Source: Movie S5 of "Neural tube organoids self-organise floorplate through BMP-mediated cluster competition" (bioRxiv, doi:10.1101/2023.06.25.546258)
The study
The authors grow neural tube organoids, each from a single mouse embryonic stem cell (R1 line) in Matrigel, and give them an 18-hour pulse of retinoic acid from Day 2. They study how a floorplate, the ventral signalling centre of the neural tube, arises without a notochord.

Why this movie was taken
It is one of the example live recordings of retinoic acid-treated organoids, with no other drug or protein mentioned. Green is FOXA2-Venus, a fusion reporter at the endogenous locus of FOXA2, a floorplate transcription factor. Magenta is H2A-mCherry, expressed from Rosa26 to label all nuclei. It is a single merged panel, a maximum intensity z-projection of light-sheet stacks (3 µm z steps), so cells at different depths are overlaid. Stacks were taken every 15 min, starting on Day 3, about 6 h after retinoic acid removal; the movie is described as covering Day 3-5. No clock or scale bar is printed on the supplied frames.

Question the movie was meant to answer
Where are FOXA2-Venus-positive cells in the organoid, and how do their brightness and arrangement change, if at all, over time?

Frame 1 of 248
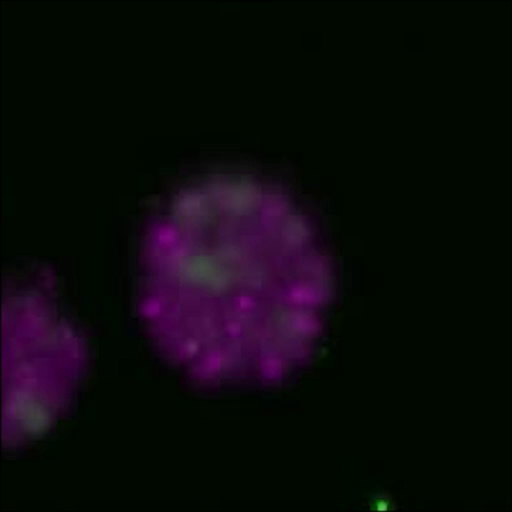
Each organoid here is a small neuroepithelial cyst grown from one mouse embryonic stem cell, its cells normally forming a polarised epithelium around a lumen. In the embryo, Sonic hedgehog (SHH) from the notochord induces FOXA2 in the ventral midline of the neural tube; FOXA2 then drives floorplate identity, including the floorplate's own SHH. These organoids have no notochord, and the retinoic acid pulse reached every cell, so the movie asks how a uniform cue could lead to a localised signalling centre. FOXA2-Venus, made from the endogenous locus, reports how much FOXA2 protein each cell holds, while H2A-mCherry marks all nuclei.

About 6 h after retinoic acid removal, some cells already contain FOXA2, but at low levels and without a single domain. Weak Venus patches lie in the interior of the projected organoid and near several parts of its edge, among many nuclei with little or none, and the neighbouring organoid has a faint patch of its own. Because depths are overlaid, the "interior" patch may sit on the near or far wall. The compact, bright H2A spots are condensed chromatin, probably dividing or dying cells. One frame cannot show whether these early FOXA2 cells will persist, switch off or gather.

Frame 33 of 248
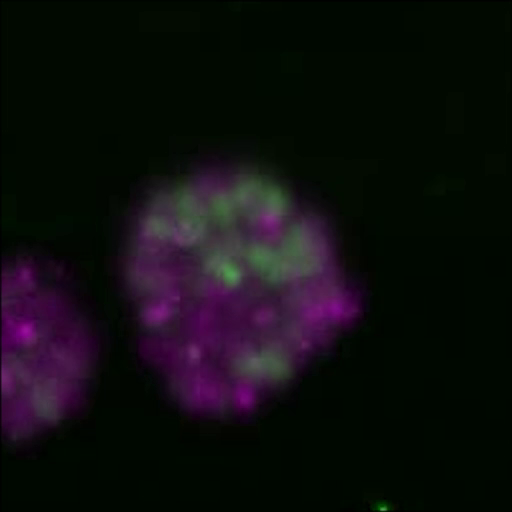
FOXA2 is now building up in many more cells, so over about 6 h the organoid has gone from a few weakly positive cells to a scattered population. The rise is uneven in time: Venus stays faint for roughly the first 4 to 5 h, then strengthens and resolves into many nucleus-sized spots. Most lie in one half of the organoid, interspersed with FOXA2-low nuclei, but a separate group has brightened in the opposite half, so there is still no single domain.

Six hours allows at most about one division, and division alone would not raise the signal per nucleus. Many cells are therefore probably switching FOXA2 on, or raising a low level, at different times after the shared retinoic acid pulse. Positive feedback by FOXA2 on its own gene could sharpen small initial differences, though the movie does not test this. The organoid's projected area has also grown by about a third, consistent with growth. Its neighbour remains weakly positive, so timing or level differs between organoids too.

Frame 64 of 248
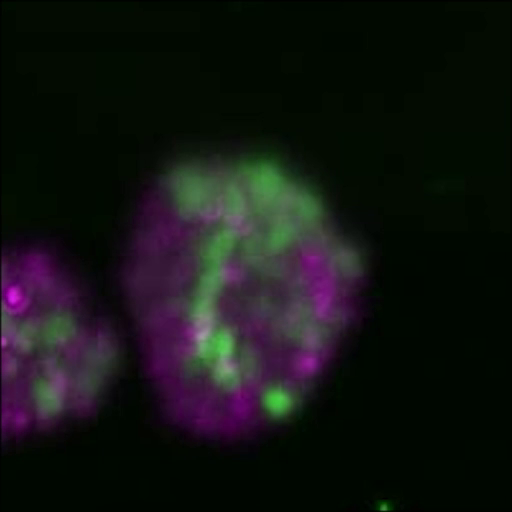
FOXA2-positive cells are becoming brighter and segregating from FOXA2-low cells. Over about 6 h the scattered cells at one pole have consolidated into an almost continuous cap, while one flank has become largely Venus-free. The opposite group persists and brightens, and late in the interval a narrow row of positive nuclei lines up between it and the cap, beside a dim central region that may be lumen. Domains are thus forming, but not yet a single one.

Cells probably sort by changing neighbours, perhaps through FOXA2-dependent adhesion, while some weakly positive cells may switch FOXA2 off. Without tracking, and with depths overlaid, tissue rotation could also contribute to the apparent alignment.

One very bright, rounded cell now sits at the outer edge; it may be extruding or dying, or rounding for division. The neighbouring organoid has caught up partly, with several distinct positive nuclei still scattered, supporting a difference in timing between organoids.

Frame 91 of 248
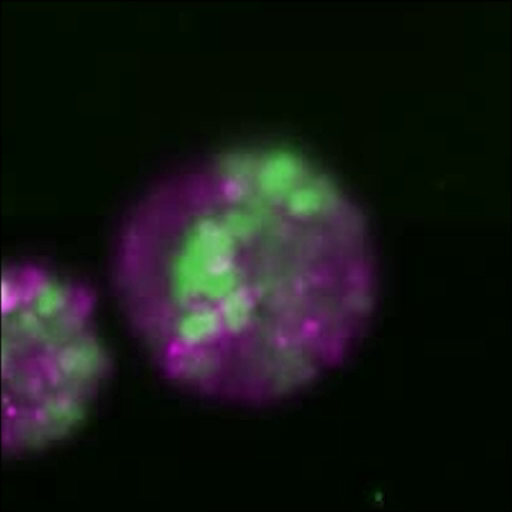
FOXA2-high cells are gathering into a compact cluster, and FOXA2 per cell is still rising. Over about 5.5 h, the narrow row and the group opposite the cap broke up, rejoined by about halfway, then thickened into the brightest domain so far. A maximum projection does not add overlapping signals, so this brightness probably reflects more FOXA2 per nucleus; from about the middle of the interval the brightest nuclei reach the display limit, so later increases there are hidden. The cap thinned while retaining positive cells; two of its nuclei are now distinctly brighter, and weaker cells bridge it to the cluster.

The bright, rounded edge cell now looks unlikely to have been dying or extruded: it stayed bright and approached the cluster, and may be one of the two positive nuclei now beside it. That favours cells joining by rearrangement, though rotation could contribute. Clustered cells might reinforce FOXA2 through shared SHH, which is not imaged here.

Weakly positive cells on the other flank brightened slightly until about midway and have since begun to fade, so resolution is under way but incomplete. The neighbour has brightened too, but its positive cells remain dispersed.

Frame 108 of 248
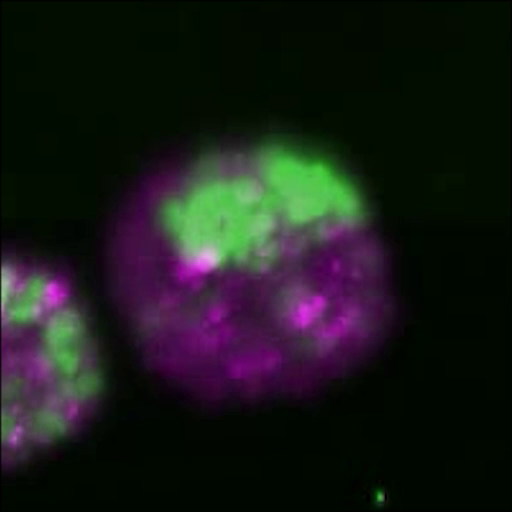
FOXA2-high cells are now pulling together into two large, adjoining domains on one side of the organoid, in just over 3 h. The two positive nuclei beside the cluster merged with it within the first half hour to hour. The elongated cluster then shortened and rounded up while drawing closer to the cap, as expected if FOXA2-high cells prefer contact with each other. The H2A pattern shows no steady turning in the plane of view, which favours movement within the tissue, although tilting about another axis could account for part of the shift. The cap changed later and faster: its few bright nuclei became a solid patch mainly in the second half, probably through rising FOXA2 in neighbouring cells plus packing. Signal there is now nearly uniform and at the display limit, so further increases are hidden.

Weakly positive cells on the opposite side have largely faded, with a few faint ones left. This sharper contrast favours FOXA2 loss in cells outside the domain, perhaps alongside sorting, but without tracks movement out of those regions remains possible. The neighbour's positive cells are brighter and beginning to form small groups, still several rather than one.

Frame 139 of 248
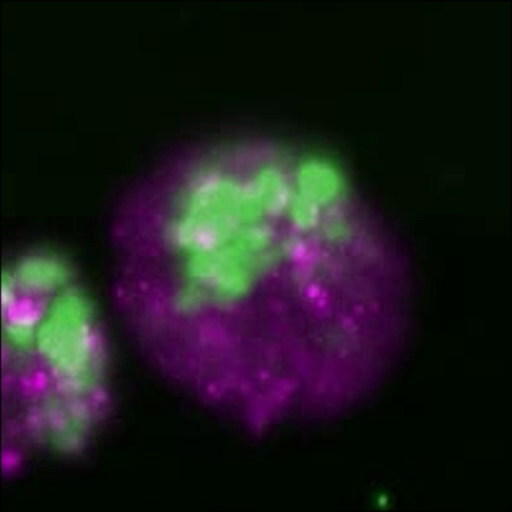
The FOXA2-high cells have joined into one main domain, the first time this organoid has had a single principal FOXA2 territory. The two adjoining domains fused within about 45 min. Over the remaining 5 to 6 h the cluster kept remodelling: individual bright cells bulged from its margin, and by the end a small group at the old cap side was only loosely attached. Contacts among these cells therefore seem fluid, although tissue rotation could also pull the group apart in projection.

The domain's projected area barely changed while the organoid's grew by about a tenth, and the opposite side is now almost Venus-free. FOXA2 is thus not simply propagating from cell to cell. In the mouse neural tube, too, floorplate-derived SHH does not extend the floorplate into its neighbours (PMC11501038); SHH from the cluster, if present, may instead pattern neighbours into other ventral fates.

A compact H2A spot overlies the domain for about 4 h, longer than a normal mitosis, but it drops out midway. It could therefore be dying-cell chromatin or two cells dividing in succession.

The neighbour's small groups have merged into fewer, larger patches, repeating the sequence later.

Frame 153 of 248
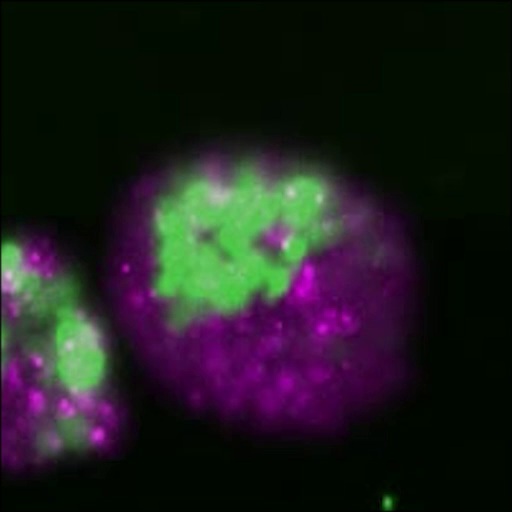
The FOXA2-high cells have closed ranks into one continuous, broader domain in under 3 h. The loosely attached side first separated almost completely, then rejoined by about 1 h, making an arch of positive cells. Projected FOXA2 area rose most during that first hour or so, then more slowly, and the hollow of the arch filled mainly in the last half hour. The temporary separation supports fluid contacts that re-form, rather than a lasting split.

The domain now covers about a quarter of the organoid's projected area, up from under a fifth. Division, rising FOXA2 in marginal cells, or the domain turning to face the viewer could each explain this. Small Venus-poor gaps remain inside it; in a maximum projection, these mean no bright FOXA2 cell lies there at any depth. The opposite side stays nearly negative, so any recruitment is local.

In the neighbour, separate positive cells gathered into a compact, rounded cluster, again consistent with preferential adhesion, while another positive group stays apart.

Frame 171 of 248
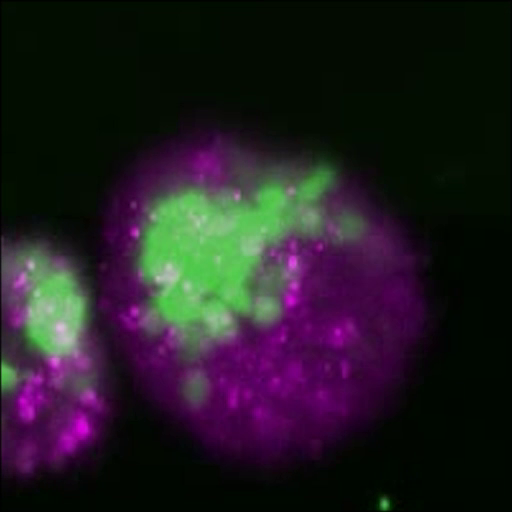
The FOXA2-high cells are holding together as one domain, but its outline is still being remodelled. Over just under 4 h the broad sheet first drew in, and its upper side dimmed and split into lobes. It then re-formed from about midway as a solid mass with a narrow arm of positive cells reaching the organoid's edge. About a tenth of its projected area was lost within 45 min, too fast for a substantial loss of cells, and was regained by the end, so this change was probably mostly rearrangement or tissue turning. Because the organoid kept growing meanwhile, the domain's share of it fell back to about a fifth.

Several weaker, rounded positive cells now fringe the domain. One separate weak cell, distinct for about the last 1.25 h, lies well outside it without brightening; it appeared just after weak cells bulged from the nearby fringe, so it may have left the domain, though cells gaining or losing FOXA2 are possible too. The opposite side remains almost negative, so the boundary is stable though not perfectly sharp.

The neighbour's compact cluster persists while its separate upper group fades, by FOXA2 loss, joining the cluster or rotation. A condensed H2A spot over that cluster stays bright for just under 2 h, with interruptions before and after, so dividing and dying cells are both possible.

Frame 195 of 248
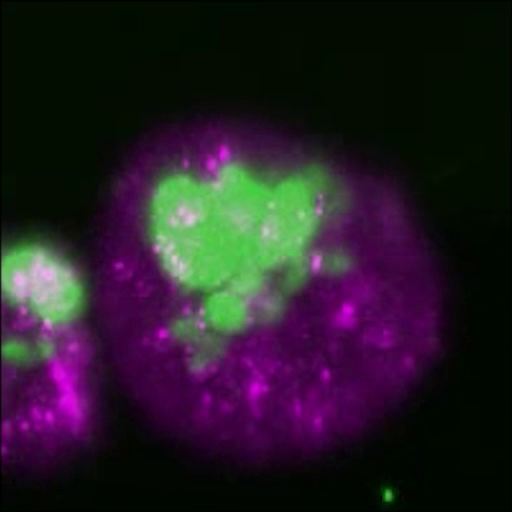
The FOXA2-high cells are compacting into one smoother-edged domain over nearly 5 h, while weak cells at its fringe remain unsettled. The positive arm that reached the organoid's edge shortened and lost its bright tip from about midway, and the domain ended as broad, rounded lobes. Tighter cohesion among FOXA2-high cells would produce this, although turning of the tissue could foreshorten the arm.

The separate weak cell brightened over the first 3 h, to well over half again its starting signal, as a second weak cell became distinct between it and the domain. Both then lay closer together and nearer the domain's fringe, but ended dim and poorly defined. FOXA2 can therefore fluctuate outside the domain without these cells staying strongly positive. A bright, rounded positive body appeared at the fringe only in the last 15 min, more likely a rearranged cell or small group than new FOXA2 synthesis.

The neighbour's cluster briefly extended an upper lobe, then rounded up again, favouring incorporation of nearby positive cells. A smaller group remains apart. The main organoid's opposite side stays almost FOXA2-negative.

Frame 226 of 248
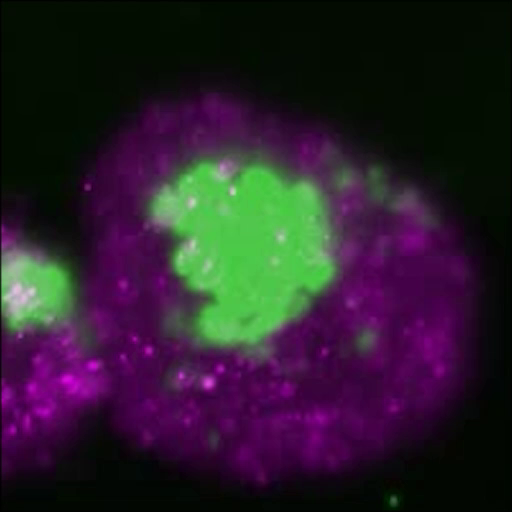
The FOXA2-high cells hold together as a single domain over about 6 h, and its projected area grows by about a quarter, in step with the organoid. The bright, rounded body at its fringe joined almost at once, within about 15 min, as a tapering extension, which narrowed and was partly pinched, then broadened into a lobe by the end. Attachment of FOXA2-high cells therefore still looks favoured, although turning tissue could change the lobe's shape.

Outside the domain, FOXA2 remains unsettled. The weak fringe cells formed a short row, brightened modestly around midway, then faded. A condensed H2A spot beside them suggests that some may be dying. From about 4 h, several small positive cells appeared along the previously Venus-poor flank, two of the brightest next to a bulge of the domain's margin, and mostly dim by the end. They may be cells shed from the domain, cells transiently raising FOXA2, or cells turning into better view, so that flank is no longer almost FOXA2-negative.

The neighbour's separate group disappeared within about 2 h without visibly merging, through FOXA2 loss or movement out of view, while its main cluster briefly became lobed and rounded up again.

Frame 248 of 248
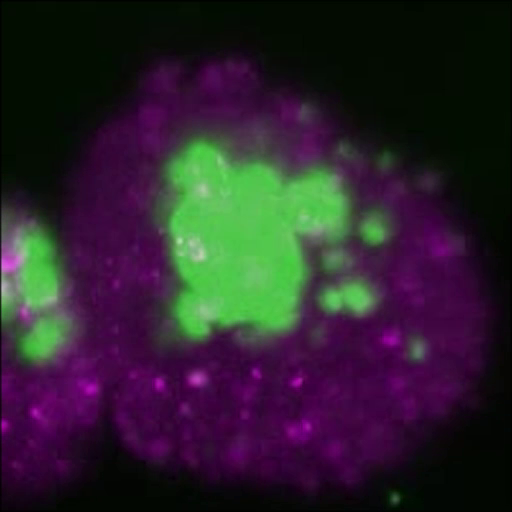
The FOXA2-high cells end the movie as one large domain, but over the last 4 h or so some are separating from it. Within the first hour or two, bright rounded cells budded from its margin and detached. They came together as one rounded body by about midway, then ended as two unequal, touching parts, more like a small group rearranging than a symmetric division. A larger lobe also pulled almost free by midway, then regained contact over about the last hour.

The rounded shapes fit cells that adhere to each other more than to FOXA2-low neighbours, but a projection cannot exclude connections lost from view by rotation. Earlier notes stressed incorporation; detachment occurs too, so sorting looks dynamic rather than one-way. These satellites stay bright for the 2 h or so that remain, so leaving the domain does not quickly extinguish FOXA2, or at least the Venus-tagged protein already made. Another positive cell brightened on that flank.

The neighbour's cluster elongated and a second bright group emerged beside it. Most of the main organoid remains FOXA2-low, so the uniform pulse has ended in a localised, still-remodelling floorplate-like territory.

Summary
In these organoids, a retinoic acid pulse that reaches every cell is followed by a patchy FOXA2 response, which resolves into a localised territory without a notochord. At the start, about 6 h after retinoic acid removal, a few cells held low FOXA2. By about 6 h of recording (times here count the distinct 15-min stacks, because one frame in five is a repeat), many scattered cells had raised it at different times. Between about 12.5 and 21 h, FOXA2-high cells at two separate sites brightened, gathered and drew together into adjoining domains. Weak cells elsewhere brightened until about 15 h, then largely faded. The domains fused within about the next hour, leaving one principal territory by 27.5 h. It then repeatedly lobed, partly separated and rejoined, and by 49 h had shed some bright satellite cells while the organoid kept growing. A neighbouring organoid clustered its cells later. The likely mechanism combines uneven FOXA2 activation, sorting by preferential adhesion and loss in some cells. SHH feedback may stabilise the result. Neither adhesion nor SHH was imaged. The H2A pattern shows no steady turning in the plane of view while the clusters join, but tilting of the tissue may contribute to apparent movements.

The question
The movie answers this partly. It is clear that FOXA2-Venus cells begin few, weak and dispersed (frame 1), become bright and clustered (frames 91 and 108), and form one main domain on one side of the organoid (frame 139). That domain is smoother at frame 195 and large at frame 248, with satellites and most of the organoid FOXA2-low. Peak brightness rises strongly until about frame 76, at 15 h, when the brightest nuclei reach the display limit; after that the bright area still expands, but further rises per cell are hidden. The domain's true position on the wall is unclear because depths are overlaid, and untracked cells cannot fully separate sorting from switching FOXA2 on or off, or from rotation.

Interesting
1. FOXA2-high satellites stayed bright for about 2 h after leaving the domain (frames 236 to 248). FOXA2 may be self-sustaining, the cells may still receive SHH, or the tagged protein may simply be long-lived. Detachment is moderately certain, since connections may be hidden in projection. Tracking in 3D for longer, and isolating FOXA2-high cells with or without a SMO inhibitor, would test this.

2. After fusion, the FOXA2-high area and the organoid both about doubled in projection, so the FOXA2-high share was about 19% at frame 139 and again at frame 248, ranging from 17 to 25% between. This could mean size scaling, similar proliferation in both populations, or continued local recruitment. In the chick floorplate FOXA2-positive cells rarely divide (PMC6773814), so equal proliferation would be notable; in the mouse neural tube, specification followed by scaling, without SHH feedback spreading the domain, has been proposed (PMC11501038). Confidence in the proportion is moderate and in its cause low, because rotation alters projected area. Volume segmentation across organoids of different sizes, with division counts, would test it.

3. Condensed H2A spots recur over or beside FOXA2-positive cells (for example frames 118 to 128 and 195), but those followed over the domain drop out between stacks, so they could be successive divisions as well as dying cells. Cell death may help refine the domain, but spots also lie elsewhere and depths overlap, so confidence is low. A live caspase reporter in 3D, and caspase inhibition, would show whether death is enriched there and affects the boundary.

